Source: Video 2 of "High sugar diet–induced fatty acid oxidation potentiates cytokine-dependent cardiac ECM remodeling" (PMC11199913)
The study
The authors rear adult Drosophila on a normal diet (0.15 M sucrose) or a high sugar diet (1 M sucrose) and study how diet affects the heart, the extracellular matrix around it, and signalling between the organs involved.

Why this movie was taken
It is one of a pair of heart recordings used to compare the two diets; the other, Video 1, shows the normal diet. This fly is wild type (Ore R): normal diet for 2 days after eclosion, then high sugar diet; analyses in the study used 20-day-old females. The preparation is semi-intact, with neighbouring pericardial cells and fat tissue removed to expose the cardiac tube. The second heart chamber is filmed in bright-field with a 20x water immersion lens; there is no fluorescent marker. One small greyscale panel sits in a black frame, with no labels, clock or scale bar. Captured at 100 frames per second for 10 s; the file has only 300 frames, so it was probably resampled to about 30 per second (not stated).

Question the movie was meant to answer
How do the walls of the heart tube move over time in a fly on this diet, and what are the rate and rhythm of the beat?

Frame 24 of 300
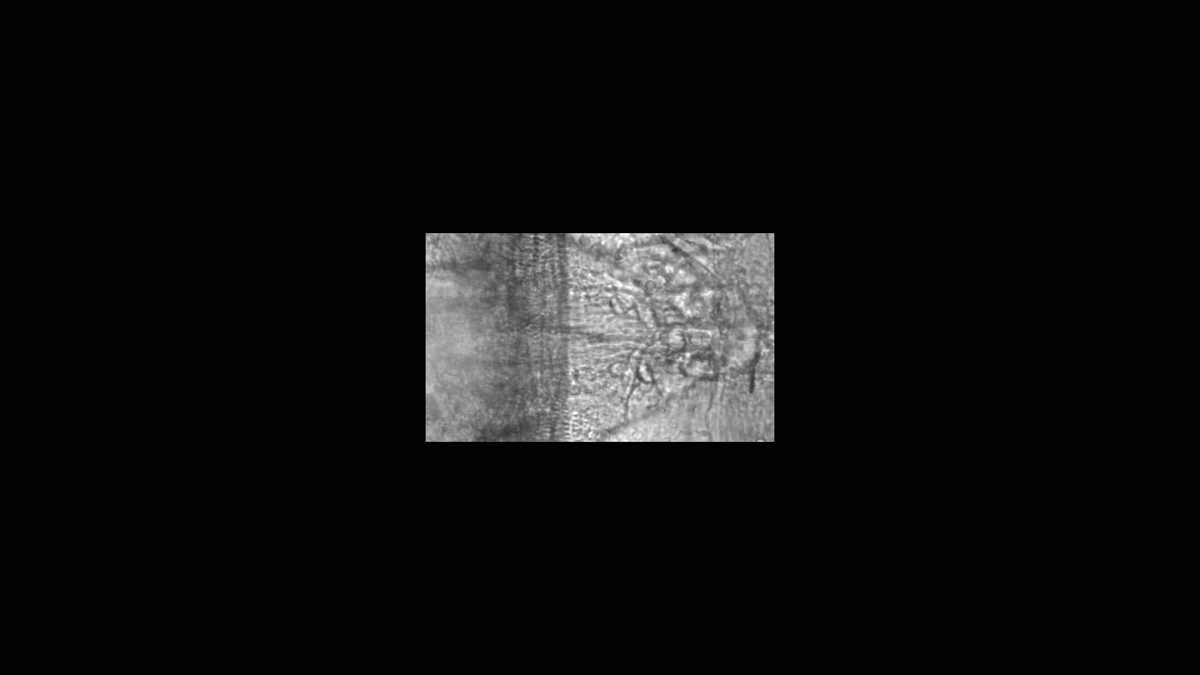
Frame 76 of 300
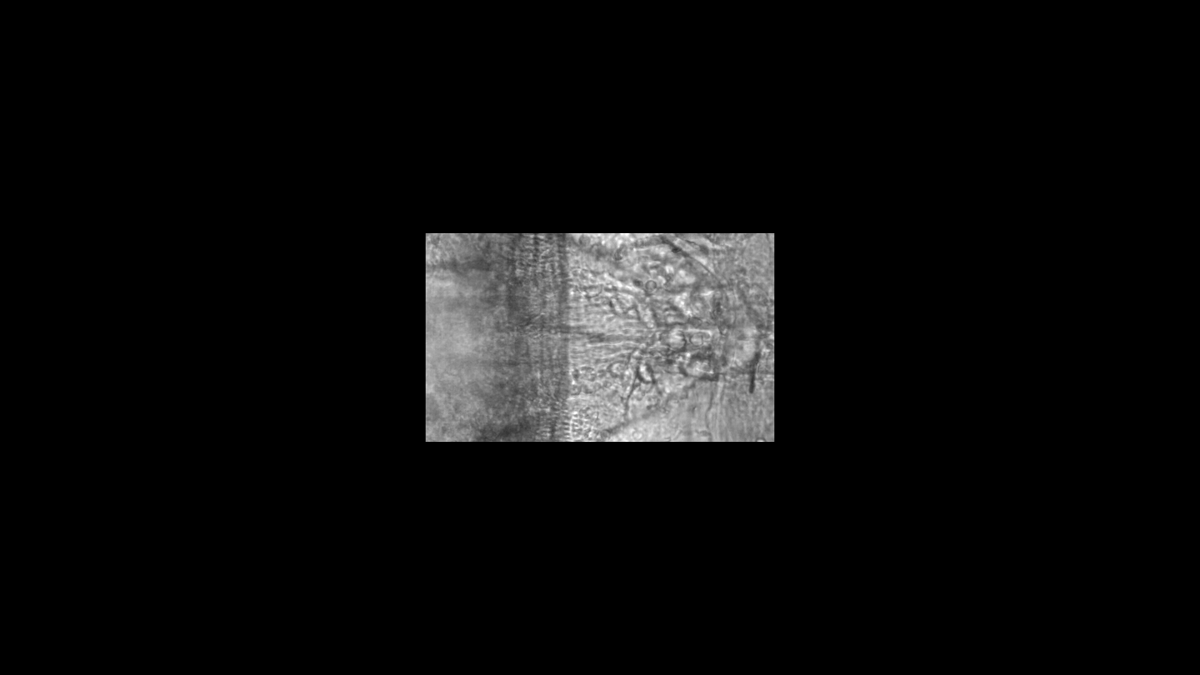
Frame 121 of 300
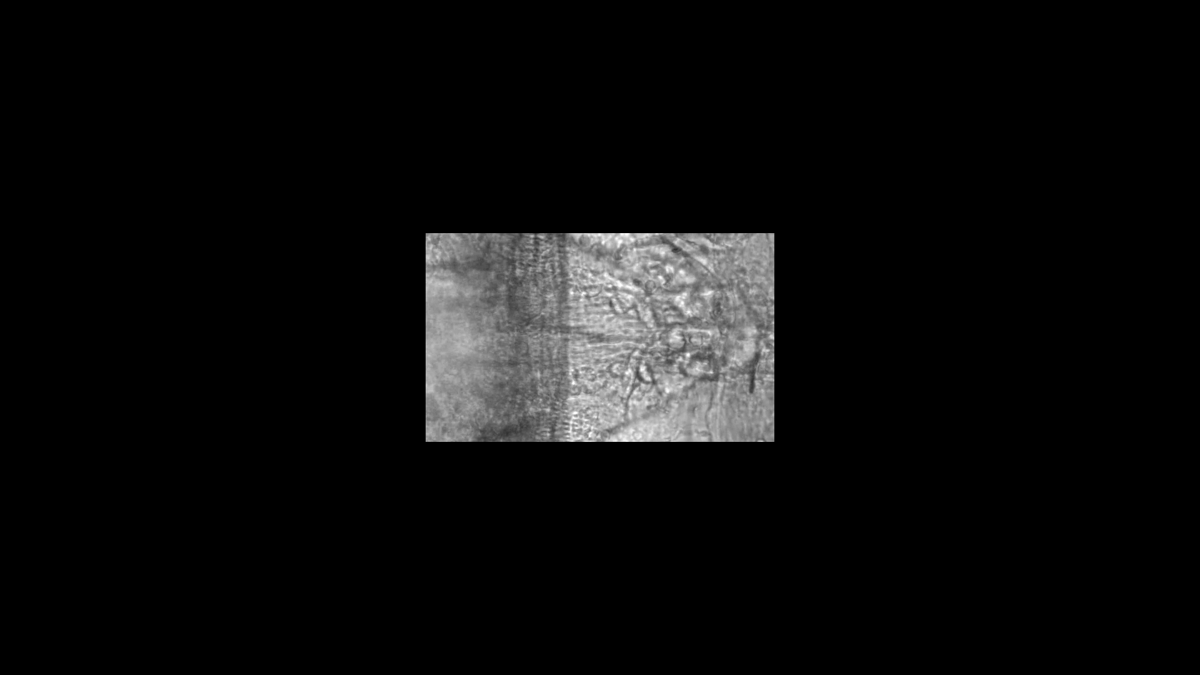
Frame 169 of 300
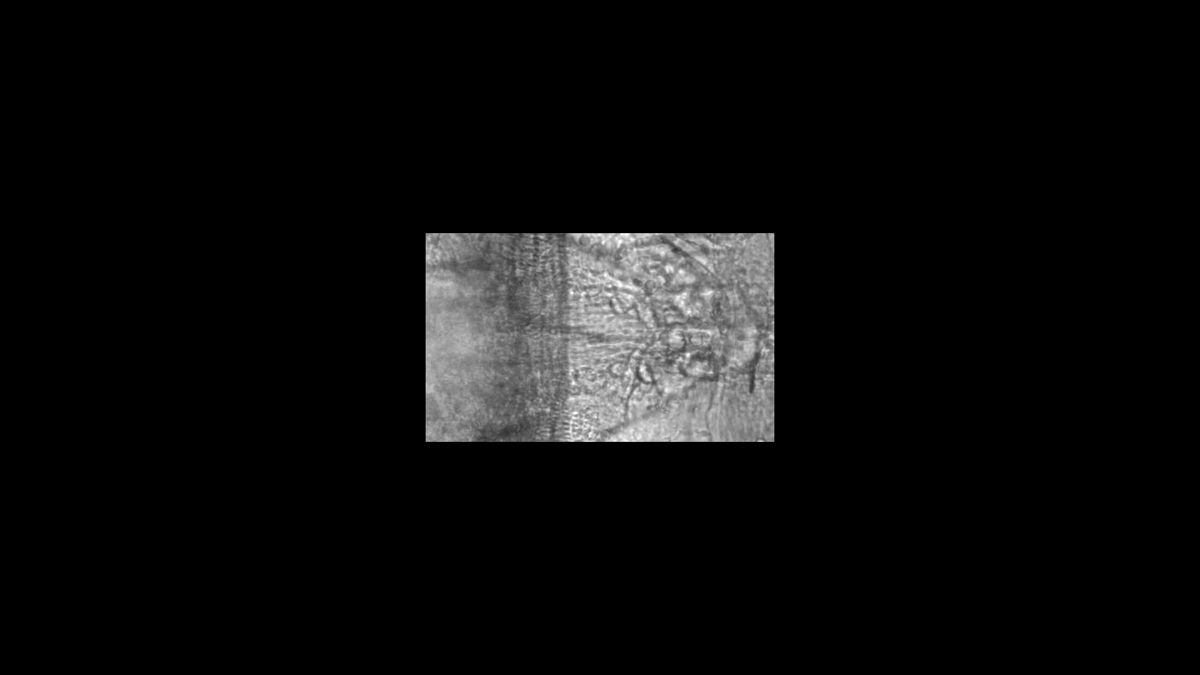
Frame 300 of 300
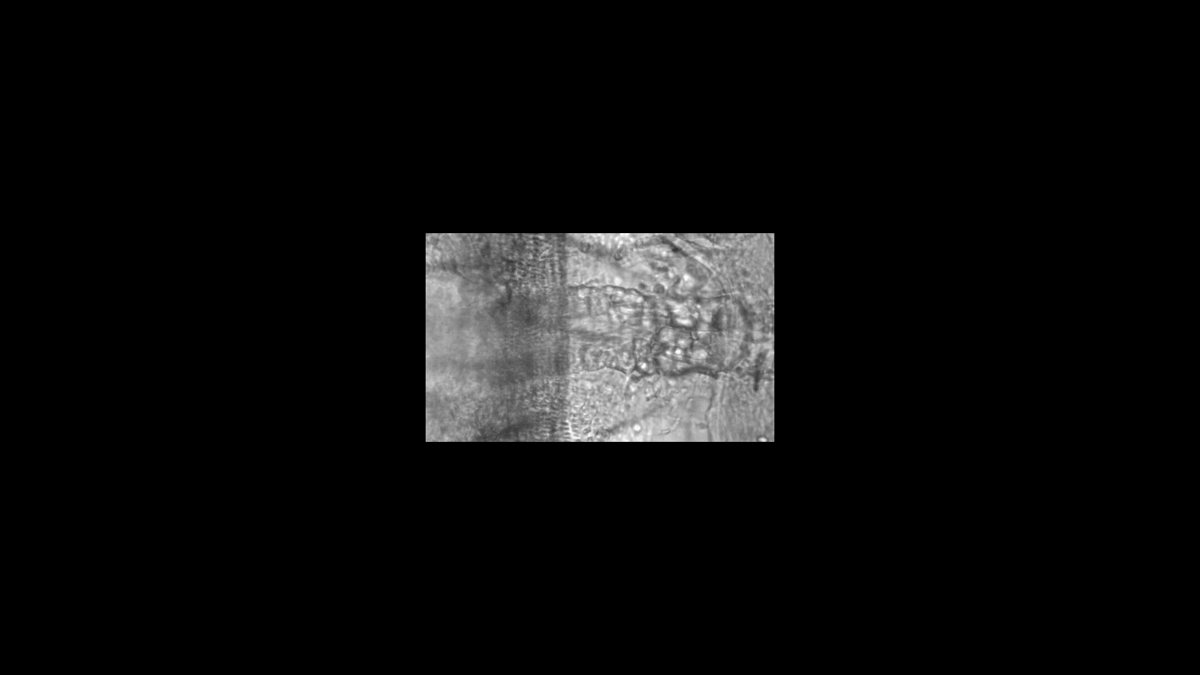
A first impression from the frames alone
Each close pair behaves like one slightly stretched pacemaker cycle: both show 10 frames then 17 frames. The onsets I counted are 55, 65, 82 for the first pair and 245, 255, 272 for the second, so both pairs have the same internal interval (10 frames) and the same return interval (17 frames). If the second member of each pair is ignored, the remaining onsets are 22 to 27 frames apart (mean 24, spread about 7% of the mean, against roughly 24% when every contraction counts). The return is too early for a full reset, which would give about 23 to 24 frames after the second member. It is slightly too late for an undisturbed interpolated beat, which would come about 14 frames after it. The inference is that the second contraction delays the main pacemaker by only about 3 frames (0.1 s at real-time playback), so the unevenness may be an added event on a fairly steady clock. This sharpens Note 6, which only said that no long compensatory pause followed. Only two pairs exist, so the match could be chance.

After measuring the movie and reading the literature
Sugar-fed fly heart: paired beats, no steady clock
The matching 10- and 17-frame gaps in both close beat pairs of this sugar-fed fly heart are real, but a third, half-merged pair has different timing, and in two other sugar-fed flies a close pair set the rhythm back by nearly a whole beat, so a steady clock running underneath is not a general explanation.

The observation stands. In this sugar-fed fly's heart, 2 of 2 full close pairs have nearly the same timing: 10.2 then 16.7 and 10.6 then 16.4 frames, stable across thresholds. No frames are repeated or spliced there, and the paper's printed M-mode shows the same events. Dropping second members lowers beat spread from 24% to 6.6%.

The explanation is only partly supported. A third close event was missed: the beat at frame 220 starts to reopen at 223 and closes again at 226, a lag of about 6 and a cycle of 25 frames. Also, both first members are already short, about 6 frames against 9.7 for nine ordinary beats. Something differs before the second contraction begins.

The other flies disagree with a general clock rule. Double contractions occur in 3 of 3 other sugar-diet movies (one with upd3 knockdown) and 0 of 2 normal-diet movies. Cycle length rises by 1.13, 1.28 and 1.28 frames per added frame of contraction in V4, V5 and V7; in V4 and V5 the next beat comes about a full cycle after the second contraction. In the main fly the slope is 0.61, so its return truly is early, as the reader said. That rests on two pairs, and whether the pacemaker was bypassed, reset or fired twice was not measured.

I tested whether ordinary long beats hide two merged contractions. Wall tracking showed renewed closing in 8 of 9 of them (7 of 9 by whole-field motion) and in 0 of 4 pair members, and its size followed beat duration. Three results weaken this. With a stricter cut it is 6 of 9 (p = 0.07). A single contraction held for 4 frames fits the mean trace at least as well. And a normal-diet fly, V3, shows renewed closing in 18 of 18 short beats, with 2 of 8 in V7. The test is therefore not specific, and the idea remains a possibility for this one fly, about one in five.

Repeated contractions driven by multi-peaked action potentials are known in potassium-channel mutant fly hearts (PMC5459509), and arrhythmia on high sugar is known (PMC3542070). The source plots irregularity and longer systole (Figs 1H-I, S2, S4) but, in what I read, not pair timing. What is new is small: measured pair timing, and that it differs between flies. Voltage recording with 100 frames/s film would decide: two spikes per long beat would support merged contractions, one long spike would refute them; pacing with single extra stimuli would test the clock.

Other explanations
1. Added event on a fairly steady clock (the reader's; about 25% for this fly, low as a general rule). For: total cycle 27.0 against 23.2, early return in 2 of 2 pairs, slope 0.61. Against: split beat differs; first members already short; V4 returns 17.9 and 18.4 against single cycles of about 17, i.e. a full reset, and V5 21.8 against about 19.5. That is the reader's own refuting result, but in other flies. The paced-stimulus test it needs cannot be run.
2. Long beat interrupted: ordinary beats are single prolonged contractions that sometimes relax and re-contract (about 12%, overlapping with the main explanation). For: held-contraction fit. It differs only in what an ordinary beat is.
3. Second contraction started at another site (about 3%). Onset order across the field is not visibly reversed (far right last in 14 of 14), but sampling is too coarse to exclude it.
4. Editing artefact (below 1%): no repeated or spliced frames at the pairs; same events in the printed M-mode. Chance similarity of n = 2 pairs is untestable.

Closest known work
PMC5459509 (opened) is nearest: sei (hERG) and KCNQ mutant fly hearts fire two-peak or bursting action potentials, with peaks matching wall movements 1:1; old wild-type hearts show triggered action potentials. Same: repeated contractions in close succession. Different: mutants or age, not sugar diet; no return-interval analysis in the passages read.
PMC3542070 (opened): high-sugar flies have arrhythmia, at six weeks fibrillation and asystole. Different: no analysis of pair timing in the passages read.
PMC11199913 (source, opened): prints these events in M-modes without timing them.
PMC4758921, PMC7324573 (optical pacing; search openings only, not opened).
Left as new: only the pair timing and its fly-to-fly difference (4 HSD recordings including this one).

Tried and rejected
Re-closing as a mark of hidden double contractions: rejected as specific evidence after V3 (ND) gave 18 of 18 and V7 2 of 8 short beats; V3 was wrongly left out of a check. V3's signal is noisy at peak contraction (diastolic step 95th percentile 0.22), so it may partly be tracking error, but I cannot show that. First version of the metric had a wrong window (discarded). First held-contraction fit had an index error; corrected in a check, it fits slightly better than two pulses. Within nine ordinary beats, duration does not significantly predict cycle (slope 1.21 +/- 0.59, p = 0.08-0.11). Opposite wave direction: no sign, low power.

